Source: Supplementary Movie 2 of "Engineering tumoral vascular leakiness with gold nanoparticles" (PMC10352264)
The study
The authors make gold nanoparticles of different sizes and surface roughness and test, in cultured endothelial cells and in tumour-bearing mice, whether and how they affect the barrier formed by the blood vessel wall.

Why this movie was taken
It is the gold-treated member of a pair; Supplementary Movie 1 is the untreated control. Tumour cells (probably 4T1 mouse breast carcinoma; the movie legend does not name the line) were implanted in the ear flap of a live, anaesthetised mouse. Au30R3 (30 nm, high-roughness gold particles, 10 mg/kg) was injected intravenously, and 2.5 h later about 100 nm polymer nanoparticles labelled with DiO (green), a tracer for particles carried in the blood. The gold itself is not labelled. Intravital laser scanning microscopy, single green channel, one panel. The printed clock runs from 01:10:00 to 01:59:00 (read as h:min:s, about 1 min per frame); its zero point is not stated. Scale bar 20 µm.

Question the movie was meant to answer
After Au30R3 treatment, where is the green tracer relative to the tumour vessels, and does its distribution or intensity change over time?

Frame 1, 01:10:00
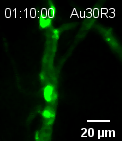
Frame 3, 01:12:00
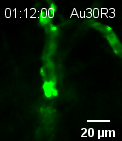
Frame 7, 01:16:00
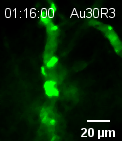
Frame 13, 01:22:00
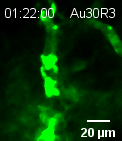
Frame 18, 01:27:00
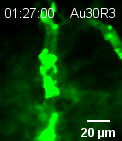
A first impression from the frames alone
A faint wall focus present at the start marks where the strand, bridge, bulge and tissue projection later form. Seen: a small dim focus lies on this wall at 01:10. It becomes a short bright rod by 01:14-01:15, a strand by 01:21-01:24, part of the bridge by 01:36 and the base of the outward bulge at 01:41-01:48. The projection and isolated spot then emerge from about the same wall position at 01:50-01:59. The notes treat these as separate events, but one wall site seems to pass from early capture to local escape over about 45 min. Inference: a pre-existing weak point, such as a loose junction, an endothelial cell already taking up particles or an attached perivascular macrophage, may decide where captured tracer later crosses. If so, early wall foci would predict exit sites. The depth shift at 01:11-01:12 makes identity across that step uncertain.

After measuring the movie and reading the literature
Early tracer speck lines up with later escape
In one tumour vessel of one gold-treated mouse, a tiny spot of trapped tracer on the wall grew for about 20 minutes and tracer later bulged and shed a small body within about 3 micrometres of that place, but a test of all early spots in this vessel gave no stable evidence that such spots predict where particles escape.

Two things must be said first. There is one movie of one treated vessel, without depth or cell markers, so cause cannot be tested. The one test of prediction that could be run, comparing all early foci with all exits along this vessel, was unstable.

The observation itself holds. A faint speck on the left wall (151-172 against a background of 14) lies 37.8 µm below the branch in frames 1-2. Rod, strand, bulge, projection and detached spot follow at 35.2-39.5 µm, and a second landmark agrees. Whole-wall scans, which do not favour the site, also find the outermost edge in frames 35-39 and the late spot there. The image jumps between frames 2 and 3; spacing to both landmarks survives, but depth identity is unproved.

Other measurements go against a single tidy site. The diffuse cloud at frames 31-38 peaks 7 µm away, the wall at 25 µm bulged without an early left focus, and alignment within 2 µm for the best of three events would arise by chance about three times in ten.

Do early foci predict exits? At one setting 4 of 7 exits lie within 3 µm of a same-side focus, p 0.014, including the strongest leak on the right, which lies 2.2 µm from an early bump beside the large clump. Yet only 3 of 18 settings are significant by distance and 1 of 18 by hit count, and none of 9 once the tissue band is moved 2.6 µm from the bright wall, where glare is less. Without the prompting focus the result is 3 of 6 (p 0.056 by hits, 0.42 by distance). The rule is neither shown nor excluded. The control has no clumps or escape by eye and cannot test it.

The simplest biology is tracer held at or just outside the endothelium. In 4T1 tumours, similar PLGA particles form clusters along the wall, outside the CD31 layer and sometimes in pericytes, and neutrophils can carry them onward. The late spot's outward move, 3.5 µm in 7 min, fits a cell process or laden cell as well as free tracer. Macrophage-linked openings are also known.

The paper reports accumulation, an aneurysm-like phase and a burst. Fig. 3j appears to show this field and marks leakage left of the clump at 103.5 min. Supplementary Fig. 16 shows bright spots at 2 min beside a later leak, without comment. What remains new is small: one early speck whose place is later an apparent exit. Z-stacks, a wall marker and many specks would be needed.

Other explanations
1. Coincidence, or glare, on a broadly filled wall (25%). For: filled wall spans about 20-55 µm by f15; chance about 0.3; the alignment test disappears farther from the wall. Against: the narrow projection and spot fall within 2 µm of the focus.
2. A particle-laden cell (macrophage, neutrophil or monocyte) sits at the wall, or arrives later, and extends or leaves (15%). For: 3.5 µm outward in 7 min, then separation; PLGA-loaded neutrophils cross tumour vessels. Against: no cell outline or marker.
3. A pre-existing weak point first captures and later releases tracer, i.e. the reader's idea (5% as a shown rule; 12% as a possibility listed under novel case, overlapping the best explanation). For: co-location here; the strongest leak, right side at 57 µm from f3-8, lies 2.2 µm from an early right-wall bump, and macrophage-linked local openings exist. Against: unstable test; cloud 7 µm away; that bump adjoins the large clump and may be part of it; foci in the right vessel and at the branch had little tissue signal nearby (to about 10 and 31).
4. Two different objects joined by the refocus (5%). For: the step is real. Against: spacing to both landmarks kept within about 1 µm by centroid.

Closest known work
Nearest: PMC10674452 (opened). Same: 4T1 tumours, PLGA particles of about 100 nm, clusters growing over 20-30 min as pinpoint or elongated bodies along the wall, outside CD31, sometimes in pericytes; neutrophils carry PLGA into tissue. Left as new: one cluster's place later showing a bulge, projection and detached spot (n=1), after gold.
PMC10352264 (source, opened): same vessel, accumulation then leakage; no focus-to-exit link.
PMC13196212 (opened): local transient dextran openings beside perivascular macrophages; no early captured focus.
PMC9672103 (abstract only): mast cells create neutrophil exit hotspots; cells, not particles.
Matsumoto vascular bursts: only as cited by the source; not opened.

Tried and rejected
Whole-frame registration across frames 2-3 disagreed with landmarks; landmarks used. Puncta detector unspecific in control; dropped. My first claim that the strongest leak has no early focus beside it was wrong: an early right-wall bump lies 2.2 µm from it. The apparently significant focus-exit alignment (p 0.014) was then rejected as unstable. Saturation hides structure inside the clumps after about frame 12.

